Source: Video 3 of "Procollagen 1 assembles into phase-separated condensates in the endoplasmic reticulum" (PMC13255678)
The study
The authors use the human hepatic stellate cell line LX-2, which makes and secretes type I collagen, to ask how procollagen I is organised inside the ER before export. They image endogenous collagen in fixed cells and a tagged version, Col1A1-mNeonGreen, expressed from a doxycycline-inducible promoter in living cells.

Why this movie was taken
Other movies follow cells making a lot of collagen; this one shows a living cell with low Col1A1-mNeonGreen expression. The caption does not name the line, but the tagged line described is LX-2; TGF-β or doxycycline treatment is not stated for this movie. Green is Col1A1-mNeonGreen; blue is Hoechst (DNA, nucleus). Left: wider view with a yellow box; right: the boxed region enlarged, green only, with a white arrowhead placed by the authors. Confocal, one frame per second, 103 frames; the printed clock runs from 00:00 to 01:42 (min:s). Scale bars 5 µm (left) and 2 µm (right).

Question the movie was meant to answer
In a cell with low expression, how is the tagged procollagen distributed, and how, if at all, does its distribution change over time?

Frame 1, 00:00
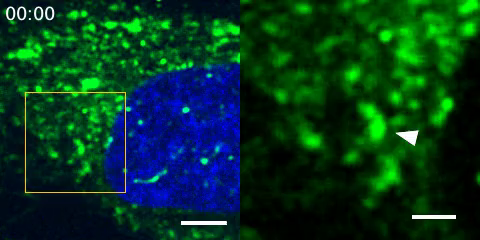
The cell, probably an LX-2 stellate cell, makes type I procollagen. In general, ribosomes feed α1 and α2 chains into the ER, where prolyl hydroxylases and the chaperone HSP47 help two α1 chains and one α2 chain wind into a stiff triple helix about 300 nm long. That rod is too long for a standard 60–80 nm COPII vesicle, so export needs TANGO1 at ER exit sites, and cargo may have to wait and be organised beforehand. Col1A1-mNeonGreen reports where the tagged α1 chain is, but not whether it is folded. The movie asks whether a small pool spreads through the ER lumen or gathers, and whether gathered pools are stable.

Even at low expression, procollagen is already uneven: many submicron foci and a few larger patches crowd the cytoplasm beside the nucleus, over a dim, patchy background that is probably ER. The arrowed body is about 1.5–2 µm long with two joined lobes, which could be two foci meeting, one dividing, or cargo filling a bent ER segment. The foci and curved streak over the Hoechst-stained nucleus probably lie in ER above or below it, or in nuclear-envelope folds. Without ER, exit-site, Golgi or lysosome markers, one frame cannot assign the foci to a compartment.

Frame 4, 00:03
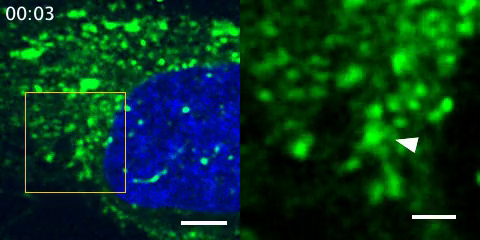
The cell keeps its procollagen in foci that change shape within seconds, far too quickly for new synthesis to explain. The arrowed body straightens, and by 3 s its upper lobe has rounded up and is joined to the lower one only by a dimmer neck. The lower lobe has become broader and more diffuse. This favours two linked pools starting to part, though a full split is not yet visible. The cluster below it also branches into two prongs.

The larger patches and the streak over the nucleus stay almost in place, so whole-cell drift cannot explain this. A rigid aggregate would be unlikely to deform this way. Probably the procollagen is loosely held and flows or is squeezed within ER tubules that are themselves moving; in other cells, ER tubules remodel on this timescale. Liquid-like condensates pinching apart would look similar, and a lobe tilting out of the confocal plane could contribute to the dimming.

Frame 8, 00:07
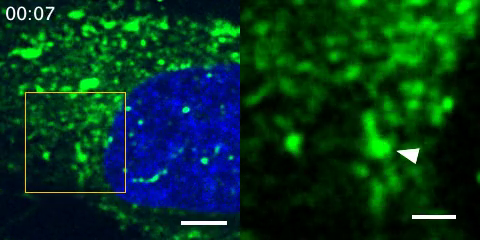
The procollagen in the arrowed body is drawing back together, so the parting suggested at 3 s did not lead to a split. By 4 s the dim neck has filled in. By 7 s the body is a compact, bright lower mass with a narrower stalk, and it has shifted about half a micron. Cargo has probably flowed from one lobe to the other through a shared lumen, though a lobe tilting back into focus could also restore the neck.

Thin strands support a tubular setting. One links the body to a small focus below it at 4 s, and another forms a loop toward foci on the nuclear side at 5 s; both are gone or too faint to see within a second or two. These are probably ER tubules that carry little procollagen and slide or pass out of focus, with the foci as fuller stretches. Fusing condensates alone would explain the strands less well. The isolated focus nearby stays compact, so some pools hold their shape better than others.

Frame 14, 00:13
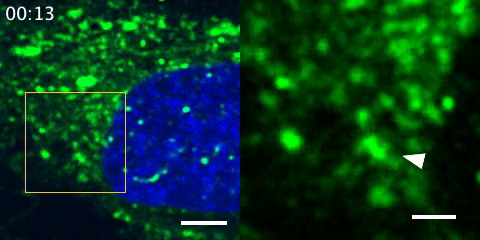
The arrowed procollagen body now appears to shed a small pool while most of its cargo stays together. At 8 s its stalk breaks up, leaving a small focus joined to the main body by a faint neck; by 9 s a dark gap separates them. This focus persists about 1.5 µm away, though it could partly be a neighbour moving in from the nuclear side. The main body rounds up by about 11 s, then stretches again by 13 s, when a faint bridge points back toward the small focus.

Rounding would suit a liquid-like pool, but renewed stretching means something deforms it, probably the moving ER membrane around it. The bridge suggests that the two pools may still share a thin tubule carrying little procollagen, so a visible split need not mean that the lumen has divided.

The isolated focus is less inert than I suggested: it shows a short tail at 9–10 s, which then shortens as the focus broadens slightly, perhaps by taking in nearby cargo.

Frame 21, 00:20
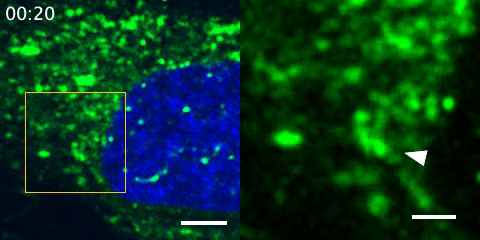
The procollagen pool that seemed to be shed at 8–9 s rejoins the arrowed body, so that event now looks like a reversible parting rather than release of a carrier. The two remain distinct, with a clear gap at 15–16 s. Signal then fills the gap at 19 s, and by 20 s they form one continuous curved band, with a fainter arm rising on the nuclear side.

Merging liquid droplets would tend to round up; this cargo instead takes a hooked, tube-like shape, as if it had spread along a bent ER tubule. One second is too short to exclude slow relaxation, however, and an arc tilting into the focal plane could also restore the link.

Below the body, a diffuse patch resolves into a narrow strand ending in a brighter tip, again suggesting a tubule. The isolated focus rounds up, then flattens into an oval while staying nearly in place, so even this persistent pool is deformable.

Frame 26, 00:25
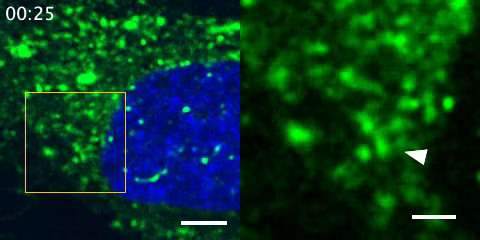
The arrowed procollagen pool gathers again, then divides differently from before. The curved band is beaded at 21 s, then shortens into an upper lobe and a broad lower mass by 23 s. At 24 s that mass resolves into a thin oblique rod and a small round focus on the side away from the nucleus. By 25 s a dim gap surrounds the focus and the rod is breaking into unequal pieces. The band does not relax into one rounded body, but these few seconds are too short to rule out droplet fusion: in another movie of this study, two larger pools took about 20 s after contact to round up. The mass may also have been two ER tubule segments lying closer than the microscope can resolve, so some of the apparent merging could be overlap rather than mixing of cargo.

A faint strand arches from the body toward a focus above it at 23 s. By 25 s that focus bears a tapering tail over 1 µm long, as if cargo were spreading along a tubule. The isolated pool tilts, broadens and shifts about half a micron toward the nucleus, yet stays whole.

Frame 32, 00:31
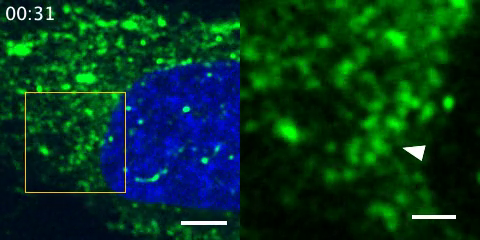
The arrowed procollagen pool opens from a compact mass into a loop, then disperses into several small foci. The focus that stood apart at 25 s rejoins the rod by 26 s, so that division was also transient. By 28 s the cargo forms a broad band reaching away from the nucleus; at 29 s it surrounds a dim centre in a ring 1.5–2 µm across. The ring flattens and fragments by 31 s, leaving dimmer foci. The isolated pool stays bright, so bleaching alone cannot explain this dimming.

A loop fits cargo spread around one mesh of an ER tubule network better than a droplet minimising its surface. Cargo lining a rounded compartment, or several foci briefly aligned, could look similar. The tailed focus loses its tail by 27 s, but arched strands reappear nearby at 28–30 s, perhaps the same tubule returning to focus.

The isolated pool stretches into a short tail, recompacts and drifts about half a micron away from the nucleus without dividing, so it probably holds its cargo more firmly.

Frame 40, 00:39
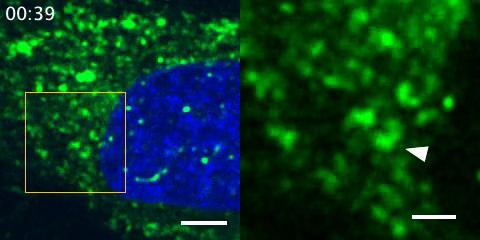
The dispersed procollagen gathers again beside the arrowhead, so the fragmentation at 31 s did not remove it from this site. A compact focus brightens by 32 s, and by 34–35 s the cargo forms a two-lobed rod resembling the body at the start. It broadens at 36 s and bends into a hook by 39 s. A neighbouring focus on the side away from the nucleus also elongates and grows into a bright, irregular patch, perhaps by taking in smaller foci nearby. A third pool, nearer the nucleus, opens from a lump into a C shape at 38–39 s.

Repeated rods and arcs in separate pools again suggest cargo shaped by curved ER membrane, though refocusing could contribute to the brightening. The isolated pool stays a bright oval until about 36 s, then dims and becomes ragged, so I overstated how firmly it holds its cargo. Slower than all this, the cell's contents drift together: since the start the nucleus has shifted by about 0.5 µm and the large patch just outside the enlarged region by about 1 µm, both in roughly the same direction. A small round focus at the nuclear edge barely moves, so the nucleus is sliding past it; it may be anchored, perhaps at the cell's base.

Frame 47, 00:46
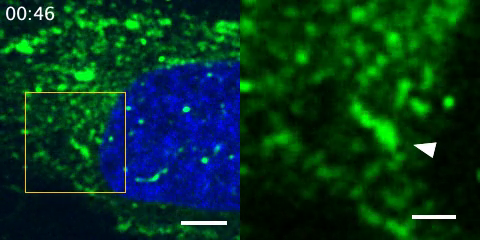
The arrowed procollagen pool joins its neighbour on the side away from the nucleus, and the pair is drawn into one elongated body. The two close their gap by 40 s and touch in a stepped shape at 41 s. They look thinner and dimmer at 42 s, then form a broader lobed band by 44 s. The larger end compacts at 45 s, yet by 46 s the whole body is a beaded rod nearly 3 µm long.

Five seconds of contact without relaxation into a sphere is weak evidence against droplet fusion, since the larger pools filmed elsewhere in this study stay lobed for longer. The lengthening says more: a droplet relaxing freely should shorten, so something probably stretches this cargo, such as an ER tubule being drawn out or straightened, with beads as fuller stretches. Two pools aligned end to end without mixing would look much the same.

The C-shaped pool also reshapes into a short, straight rod, as a bent tubule might when it straightens or turns. The isolated pool compacts at 44 s, then fades into a diffuse patch, while the round focus at the nuclear edge stays put.

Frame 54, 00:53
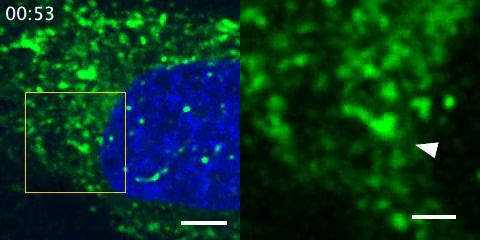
The arrowed procollagen body parts and rejoins once more, this time with most of its cargo staying in one pool. The rod kinks at 47 s and its neck dims at 48 s. By 50 s a small focus stands clear of a compact main mass, which already points a short beak toward it. The mass lengthens that way at 51 s, a thin link appears at 52 s, and by 53 s a curved tail joins them.

Reconnection along nearly the same path suggests a persistent, probably ER, tubule between the pools that was too poor in cargo to see. A small focus returning by chance or tilting into focus remains possible. The main mass's angular outline could mark a tubule junction, but that is a guess.

The rod nearer the nucleus shortens into a rounded focus by 51 s, so some pools do round up, or turn end-on. One larger patch farther out grows a tapered extension by 53 s, so even these patches can deform.

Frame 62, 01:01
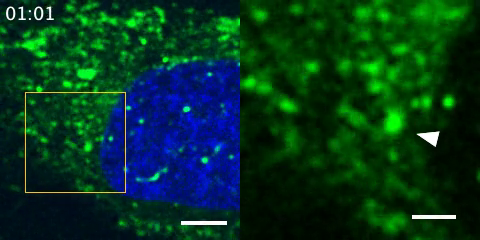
The arrowed procollagen pool withdraws from its tail, is briefly linked to it again, and ends as a compact mass that holds most of its cargo. The tail thins at 54 s and breaks into a faint patch and a short stalk by 56 s; the main mass has rounded up by 57 s. At 60 s an arc of dim beads again reaches from the mass along much the same path, but by 61 s a gap separates a dim oblique rod from a bright oval.

This repeat supports the persistent-tubule idea from 53 s, with cargo probably moving in and out of a connecting ER segment. The tail could also be tilting through the focal plane, especially as the surrounding signal looks mesh-like at 60 s.

Two foci farther from the nucleus do something similar: a curved strand joins them at 57–58 s, then they stand apart, so linking and parting is not peculiar to the arrowed pool. The focus at the nuclear edge still stays put, while the pool beside it divides into two small foci.

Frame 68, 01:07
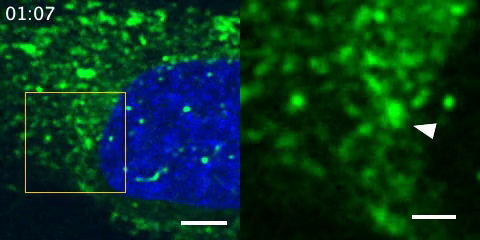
The arrowed pool keeps most of its procollagen together for these six seconds, turning and changing shape instead of dividing. It lengthens into an upright rod by 63 s, tilts and broadens at 64–65 s, and by 67 s meets a second pool on its upper side. That neighbour is a compact focus until 66 s, then becomes an oblique rod pointing at the main mass, as cargo might if it spread along a tubule toward a junction. Contact without mixing remains possible.

The dim rod left apart at 61 s gathers into a bright focus by 63–64 s, then spreads into a diffuse patch by 66 s and is largely gone a second later. Gathering is therefore reversible here too, although some cargo may simply have left the focal plane. A bright round focus appears farther from the nucleus at 67 s where only a dim patch lay, too fast for synthesis; refocusing or local gathering is likelier.

Beside the stationary nuclear-edge focus, the two small foci rejoin as a short rod by 63 s, so their division was also transient.

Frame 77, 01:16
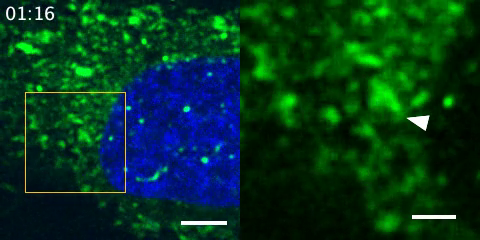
The arrowed procollagen pool merges with its upper neighbour, and this time the pair rounds up. The neighbour is a compact lobe pressed against the main mass at 68 s, and by 70 s a single bright, nearly round body about 1 µm wide remains. This is what liquid-like fusion predicts, and small pools should round up faster than large ones; cargo collecting at an ER junction, or two pools overlapping, could look the same. The body then stretches obliquely by 72 s and becomes a broader, dimmer wedge by 76 s without visibly dividing, so something, probably ER membrane, still deforms it.

The round focus that appeared farther from the nucleus at 67 s does the reverse: it flattens by 70 s, draws out into a beaded rod over 2 µm long by 72 s, and separates into two pools within a second. A beaded strand nearly 4 µm long near the cell margin at 68 s, no longer evident at 70 s, again suggests a tubule. The nuclear-edge focus stays put.

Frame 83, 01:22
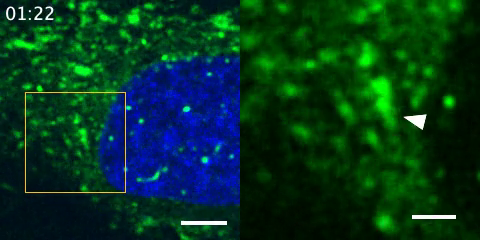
The arrowed pool keeps its procollagen together while its shape is remade almost every second. The wedge narrows to an oblique rod by 77 s, grows angular corners at 78 s, then straightens into an upright rod that, despite blurring at 81 s, is still whole and over 2 µm long at 82 s. No split is visible since the merger at 70 s, so this gathering has outlasted most earlier ones. The corners would fit cargo briefly entering the arms of an ER junction, though overlapping pools or tilting could produce them too.

The pool just above contracts from a rod through a bent form into an oval, coming close to the arrowed body without clearly fusing. Separate membranes may keep them apart, but this is a guess.

Away from the nucleus, one focus spreads into a curved band at 78 s, then shortens and swings upright by 80 s, as a moving tubule might carry it. Beside it, a C-shaped pool parts into two foci that remain separate. The nuclear-edge focus stays put.

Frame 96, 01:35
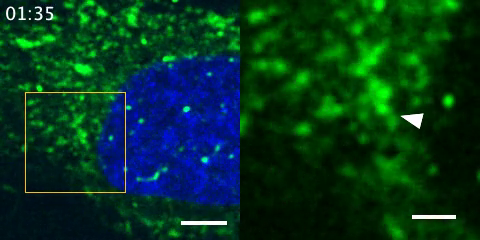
The arrowed procollagen pool nearly divides, recovers, and then becomes part of a longer branched chain. Its rod pinches into two bright lobes by 84 s, which keep a dimmer neck between them, re-form a continuous oblique rod over 1.5 µm long by 88 s and are distinct again by 91 s. The long gathering I described at 82 s is therefore better seen as two linked pools that exchange cargo or slide together than as one settled body. The pool above spreads into a diffuse patch at 84 s, regathers, and by 93–95 s becomes an angular, forked body reaching the arrowed one. Forks are expected where ER tubules meet, though overlapping pools could mimic one.

One of the large patches, well outside the enlarged region, gives clearer support for a tubular container. It thins and by 87 s has become a smooth curved rod joined to a neighbouring focus, the two together about 5 µm long. Nearer the nucleus, dimmer cargo encloses a ring little more than 1 µm across at 94–95 s, as around one mesh of an ER network.

The nuclear-edge focus still stays put, although the nucleus and the cytoplasm have by now drifted together by about 1 µm. It is therefore not carried by the nuclear envelope, and the slow drift cannot produce the second-by-second reshaping.

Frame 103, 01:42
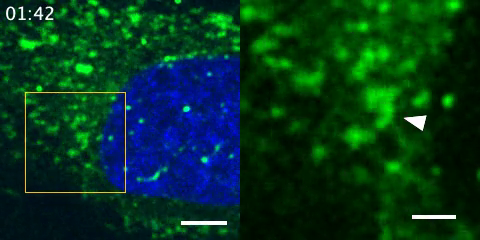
The arrowed procollagen pool leaves the branched chain but stays gathered. A narrow zigzag neck joins it to the forked pool above until 98 s. A gap separates them by 100 s, when the arrowed pool dims. At 101 s it has an open-cornered outline, and by 102 s it brightens into an angular hook. Cargo at an ER tubule bend or junction would fit, though refocusing could add to the brightening. The upper pool breaks into several foci.

The large curved rod outside the enlarged region gathers into a stout body again, its link to the neighbouring focus thinning, so even this big pool changes shape reversibly. Nearer the arrowed pool, another rod divides into two foci at 101 s and re-forms a curved band a second later. The nuclear-edge focus again stays put, having moved less than 0.2 µm since its early tail was lost while the nucleus slid about 1 µm past it.

Over 102 s, this low-expressing cell keeps its procollagen clustered while many individual clusters reshape, part and rejoin. Probably fluid cargo moves within a moving ER network, but without a membrane marker, membrane motion, condensate fusion and overlap cannot be fully separated. No export is demonstrated.

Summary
The cell, probably an LX-2 stellate cell, makes procollagen I in its ER, where chains fold into rods about 300 nm long that are too big for standard COPII vesicles. Col1A1-mNeonGreen shows this cargo in submicron foci and larger patches over a dim background from 0 s onward. Mobile pools reshape within seconds, too fast for synthesis to explain. The arrowed pool parts and rejoins (8–20 s), opens into a ring and disperses (29–31 s), regathers (34–35 s), and lengthens into a beaded rod with a neighbour (46 s). It rounds up after a merger (70 s), but stretches again, joins a branched chain (95 s) and ends as a hook (102 s). A large patch is also drawn into a curved rod (87 s) and gathers again. Slower than this, nucleus and cytoplasm drift together by about 1 µm, while a set of fixed foci does not follow. Probably cargo flows within, and is shaped by, a moving ER network; without membrane or compartment markers, condensate fusion, overlap and focal shifts remain possible. Export is not demonstrated.

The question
Partly answered. At low expression, tagged procollagen is unevenly distributed, mostly in foci and short rods over a dim background, and this clustered pattern persists from 0 to 102 s. Individual clusters are far less stable: they elongate, part, rejoin and disperse within seconds, as at 8–20, 29–35, 51–53 and 84–102 s. Some barely move, so mobility varies. Larger pools in another movie of the study also join and divide, but stay compact and take about 20 s after contact to round up, so lack of rounding within a few seconds here does not exclude liquid-like pools. The movie does not show whether foci are droplets, cargo-rich ER tubules or other compartments, whether contacts mix cargo, or whether the tagged chains are folded. It follows one optical plane in one cell.

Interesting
1. The nuclear-edge focus and the foci and curved streak over the nucleus move no more than about 0.3 µm, while the nucleus slides about 1 µm past them. They therefore do not ride in nuclear-envelope folds. They may be anchored at the cell's base, or be collagen or debris stuck to the substrate below. The contrast is clear, its cause a guess. Test: z-stacks with a plasma-membrane marker, and antibody against the tag on unpermeabilised cells.

2. Pools reconnect along nearly the same path (51–53 and 60 s), as if a cargo-poor ER tubule persisted between them. Moderately sure; tilting could mimic it. Test: fast volumetric imaging with an ER membrane marker, and photoactivation of one pool to see whether cargo crosses.

3. A large patch thins into a curved rod that joins a neighbouring focus, about 5 µm in all (84–87 s), then gathers into a stout body by 102 s. A free droplet should not hold such a shape, so membrane probably shapes even big pools. Moderately sure; the shape is clear, the membrane unseen. Test: image an ER membrane marker beside it, then depolymerise microtubules to see whether pools still elongate.

